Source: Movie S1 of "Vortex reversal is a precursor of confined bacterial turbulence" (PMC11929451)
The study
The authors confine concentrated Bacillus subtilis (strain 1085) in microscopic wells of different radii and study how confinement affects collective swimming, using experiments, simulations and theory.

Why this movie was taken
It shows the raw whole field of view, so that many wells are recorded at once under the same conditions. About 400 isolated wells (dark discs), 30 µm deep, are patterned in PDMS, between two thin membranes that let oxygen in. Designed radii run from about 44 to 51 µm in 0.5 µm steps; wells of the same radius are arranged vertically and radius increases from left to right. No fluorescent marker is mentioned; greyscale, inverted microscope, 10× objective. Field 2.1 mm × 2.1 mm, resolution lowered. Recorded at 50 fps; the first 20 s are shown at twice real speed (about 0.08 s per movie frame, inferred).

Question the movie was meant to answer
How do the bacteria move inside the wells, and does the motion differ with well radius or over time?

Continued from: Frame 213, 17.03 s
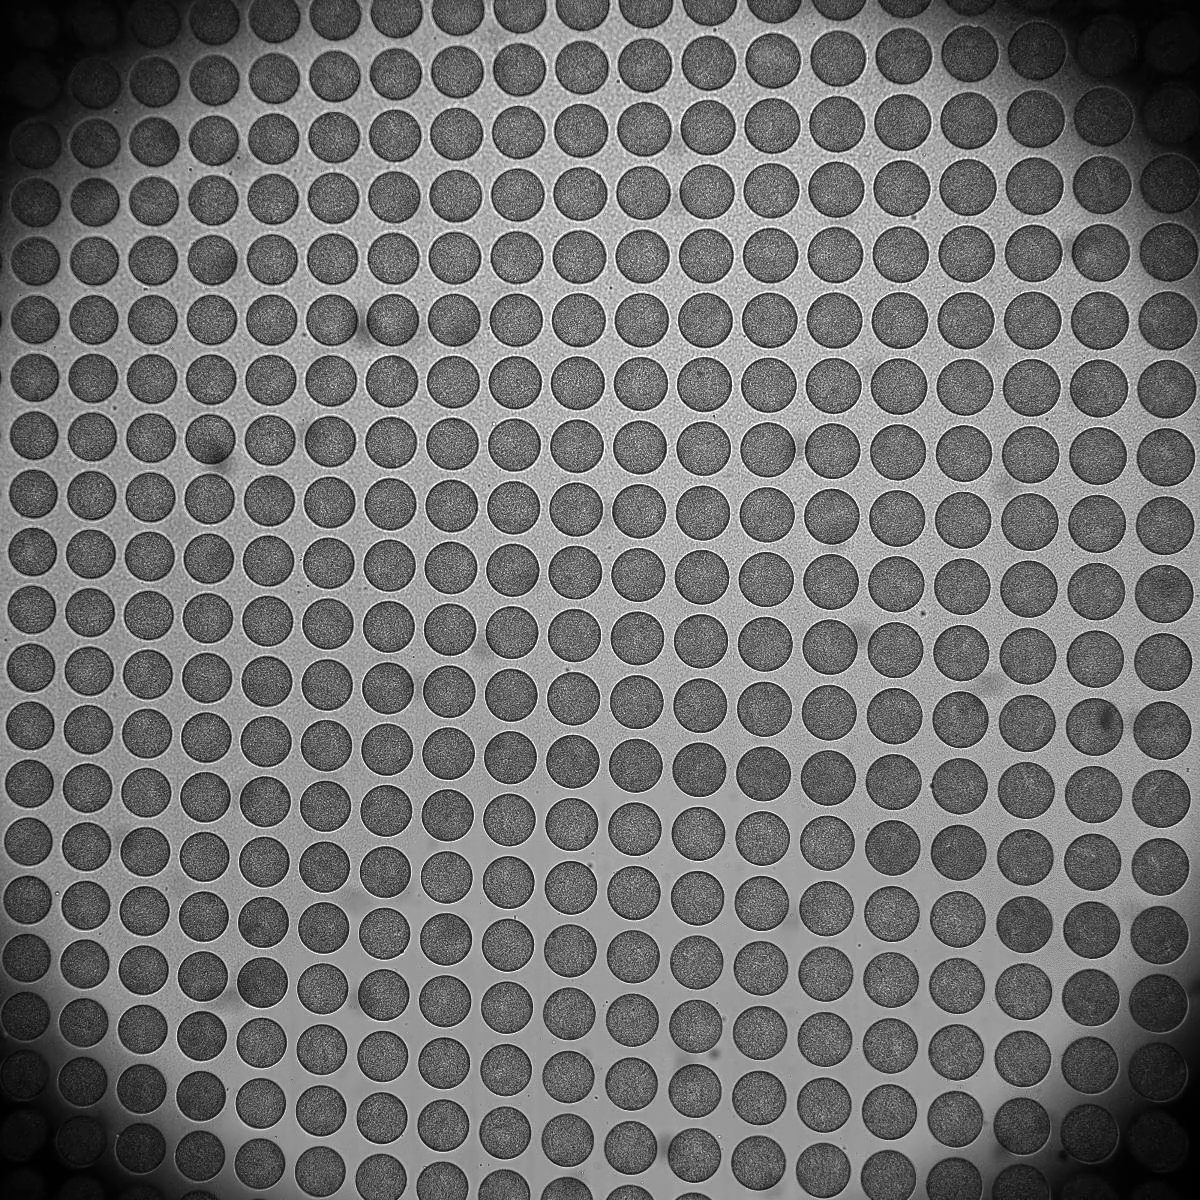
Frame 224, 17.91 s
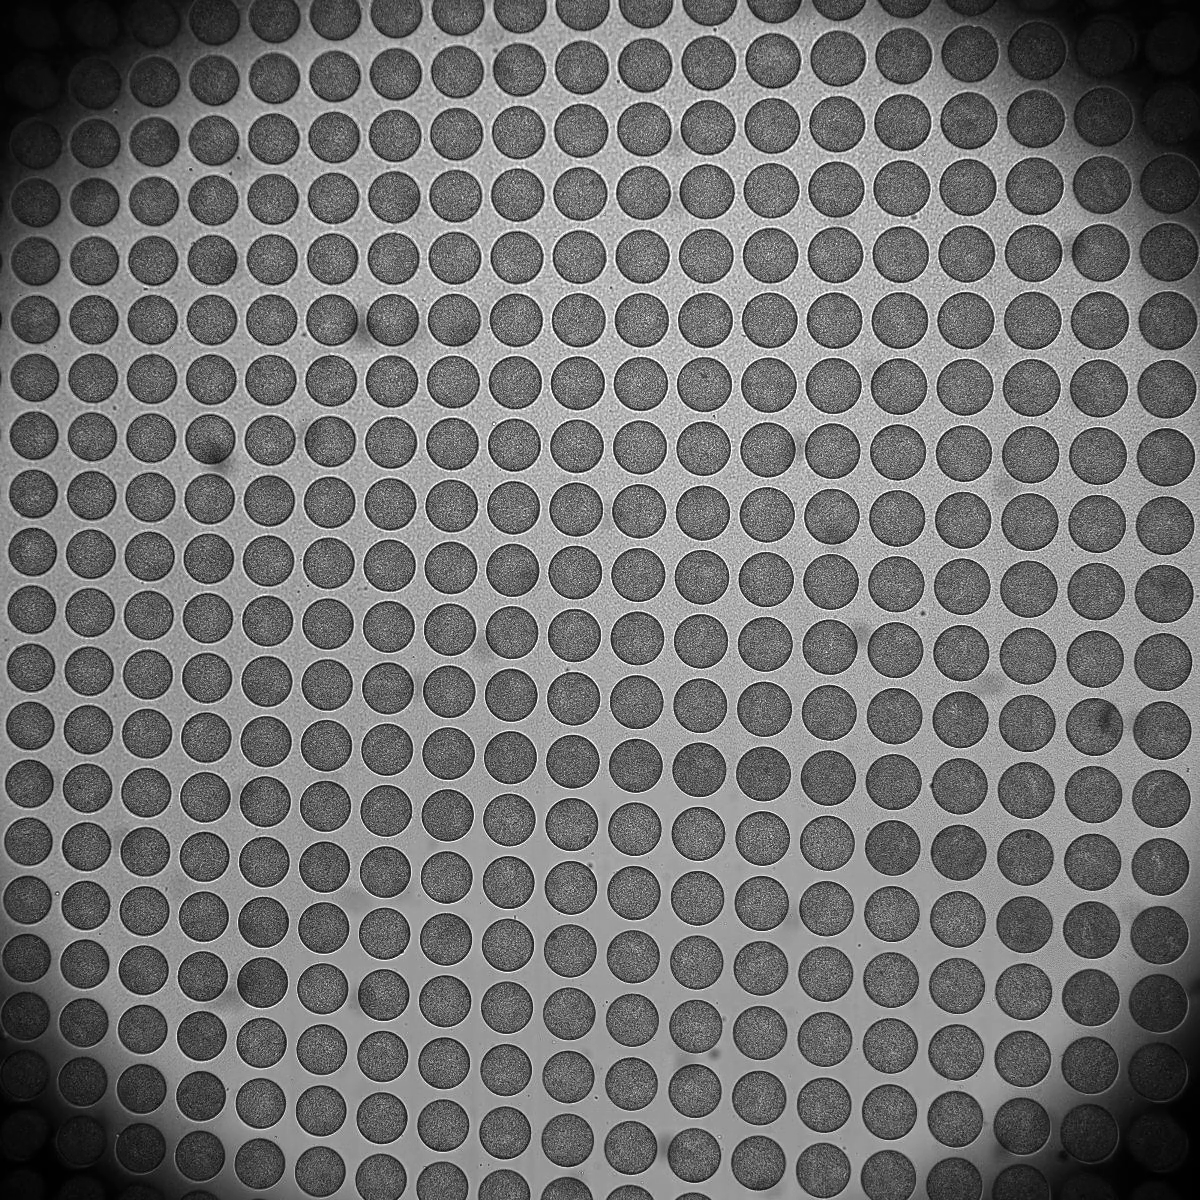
The clockwise vortex in the mid-sized well weakens. Net circulation halves, to about 6 µm/s, and the speck advances only about 8 µm in 0.9 s, still clockwise, ending nearer the centre at about 16 µm. Cells and particle slow together, so contact with a membrane is not the main cause. Local swimming falls less than net rotation, and circulation becomes uneven around the well, so the swimmers probably lose part of their common direction as groups leave the circular stream.

This time all sides still turn clockwise, unlike the loss of the counterclockwise vortex, when one side had turned the other way. The vortex fluctuates without breaking into an opposed pair.

Among the other wells, about 16 of 75 of the largest differ in net sense from the previous second, against 5 of 75 of the smallest, so weak rotation remains easier to tip at larger radius. Density stays even.

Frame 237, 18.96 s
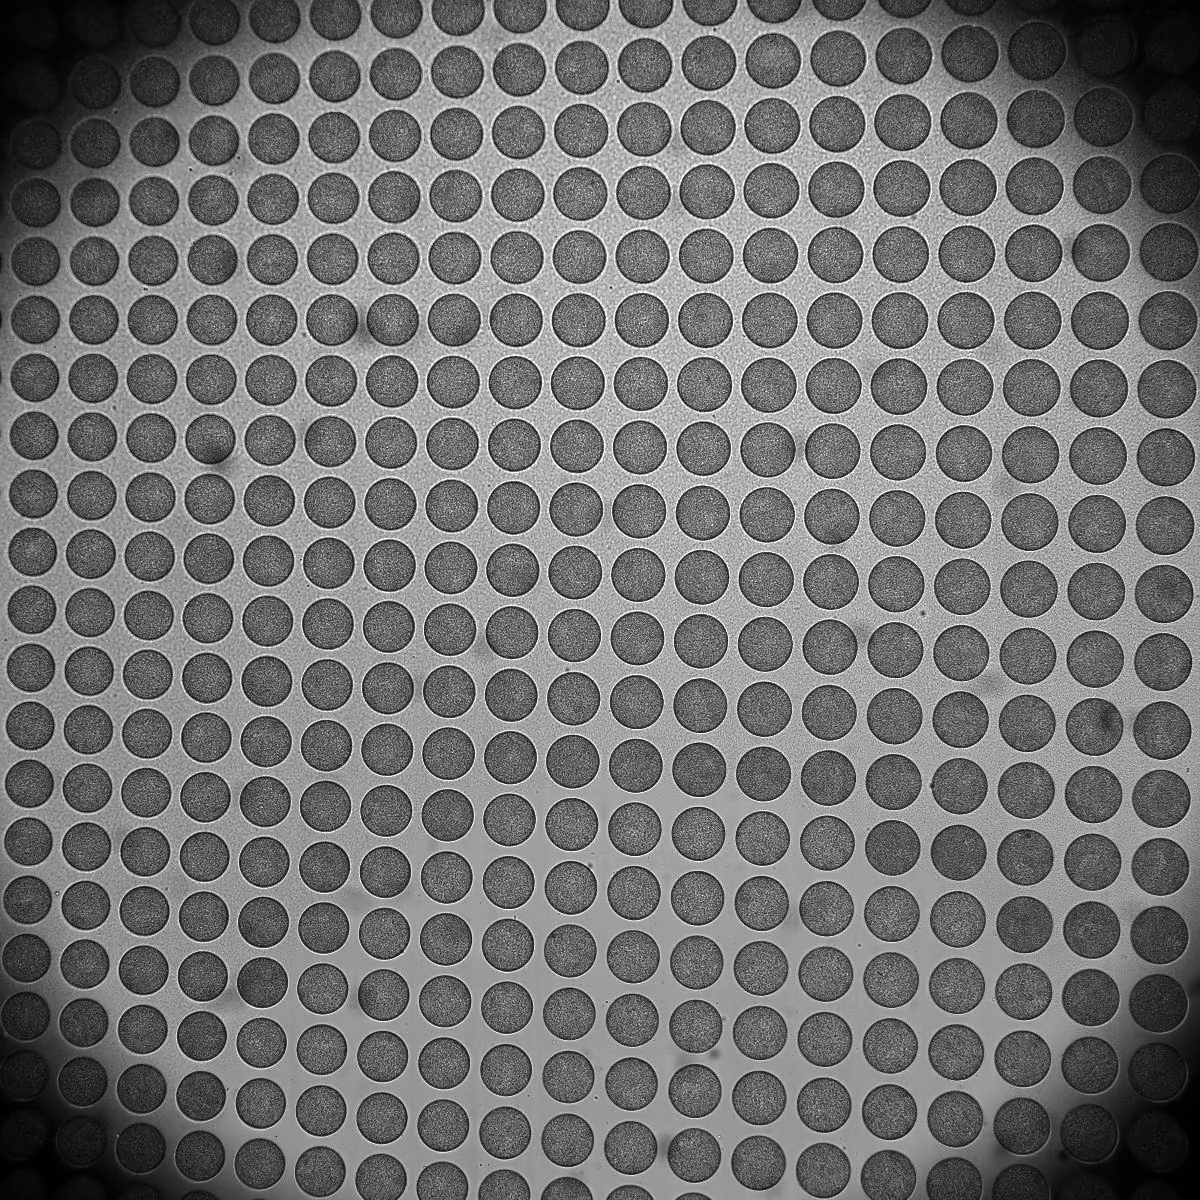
The clockwise vortex in the mid-sized well persists at moderate strength, about 7 µm/s on average. The speck is carried about 11 µm on a path that spirals inward, from about 16 to 11 µm from the centre, while still advancing clockwise by about 45°, mostly in the second half of the interval. Its inward movement therefore does not mark the end of the circulation. The cells turn more weakly on some sides of the well than on others, so the swirl is probably off-centre, which would carry a particle inward on one part of its path.

The counterclockwise vortex also ended with an inward drift, but then one half of the well had reversed. Here every side still turns clockwise, so there is no sign of a second reversal.

No other well shows a clear change of sense in this interval, and the smallest wells still turn most coherently. Density stays even at every radius.

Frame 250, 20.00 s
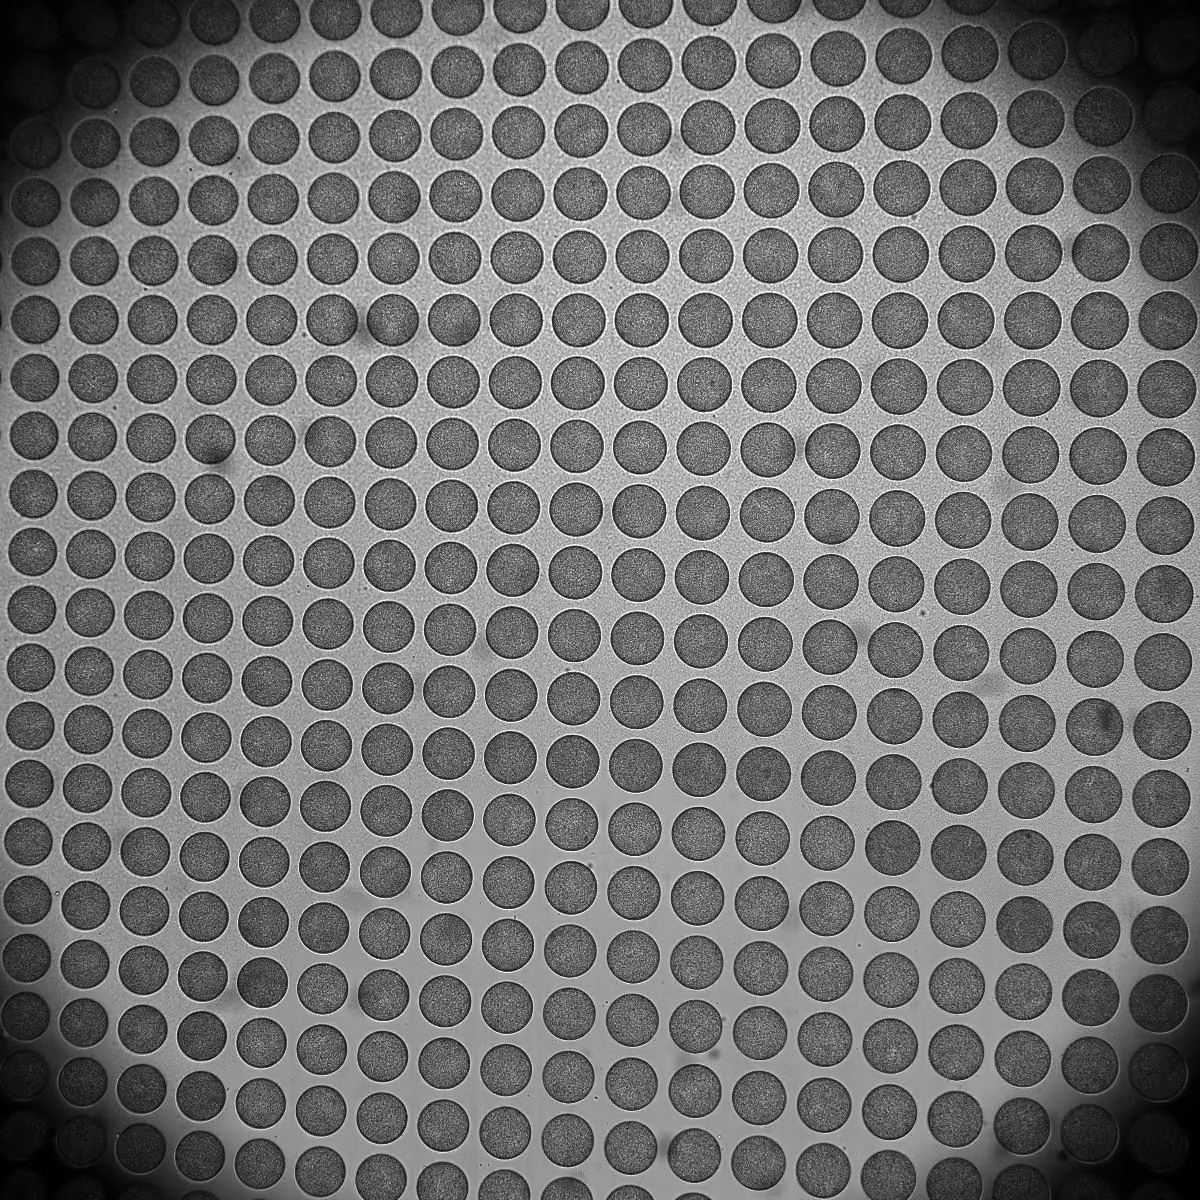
The bacteria in the mid-sized well keep their clockwise vortex to the end and it recovers slightly, to about 8 µm/s on average. The speck travels about 8 µm, another 35–40° clockwise, and moves back outward to about 14 µm from the centre. Since leaving the centre it has gone nearly once around the well in one sense, so the reversed circulation has lasted at least 8 s.

Over 20 s this well reversed once: counterclockwise, then opposed swirls, then clockwise. A second reversal, and hence a rhythm, is not shown.

Across the array, about 64 of 227 wells showed at least one sustained reversal. About 48 of 75 of the smallest wells never changed sense, against 17 of 75 of the largest, although local swimming speed was similar. Tighter walls thus probably stabilise the common direction without making cells swim faster. Cells remain evenly spread at every radius, so the effect lies in their orientation and not in their density.

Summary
Each well confines a crowded population of *Bacillus subtilis*. Flagella, driven by rotary motors, propel the cells, and respiration sustained by oxygen from the membranes powers the motors. Collisions and shared flow align dense cells into swirls. Following the grain from frame to frame shows such swimming in most wells, with net circulation mostly about 5–15 µm/s. About two thirds of wells turn clockwise and one third counterclockwise. Flow is fastest at about two thirds of the radius and almost vanishes at the wall. Density stays even throughout, as expected if packed swimmers exchange places.

One mid-sized well, which also holds a dark tracer speck, shows the sequence of a reversal. Its cells circulated counterclockwise until about 7 s, and carried the speck that way from about 4 to 7 s. Opposite halves then turned in opposite senses, net rotation changed sign at about 8 s, and the speck crossed to the centre. From about 12 s the whole well turned clockwise, strongest near 16–17 s, when the speck moved at 18–19 µm/s. The vortex then weakened but stayed clockwise to the end.

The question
The bacteria move as collective vortices that depend on both radius and time. Net rotation made up about 66% of local speed in the smallest third of wells (measured radii about 43–45 µm), 57% in the middle third and 42% in the largest (47–50 µm), while local speed was similar, about 11–12 µm/s. About 48 of 75, 39 of 77 and 17 of 75 wells, respectively, never changed sense. Sustained reversals, with at least 1.5 s in each sense, occurred in 18, 14 and 32 wells. Smaller wells thus hold a steadier common rotation; larger ones more often weaken or reverse. The trend is clear statistically, but wells of the same size vary widely, radius changes along one direction of the array only, and 20 s is too short to show regular reversal. At this lowered resolution, the number of swirls per well can be inferred only roughly.

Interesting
1. Reversal seems to be a reorganisation and not a stop. In the tracer well, opposed halves coexisted for about 3–4 s, with a stream between them that probably carried the speck inward. Over 86 sustained reversals, local speed near the change of sense was still about 90% of each well's average. The speed result is fairly sure, the paired swirls less so outside this well. Velocity fields at full resolution over minutes would show whether a second swirl always precedes reversal.

2. In the tracer well, clockwise rotation built up over about 4 s and then fell, with cells and speck changing together. Fluid inertia is too brief to explain this, so alignment among swimmers probably fluctuates. A fluorescent fraction of cells would show their orientation directly.

3. About two thirds of wells turned clockwise, with neighbours nearly independent. The excess is probably real, but its cause is unknown; cell chirality or a difference between the two membranes are guesses. Flipping the chamber, or repeating with other arrays, would test this. Wells that stayed darker showed no weaker flow than the others, so darkness may reflect out-of-focus material more than cell number.

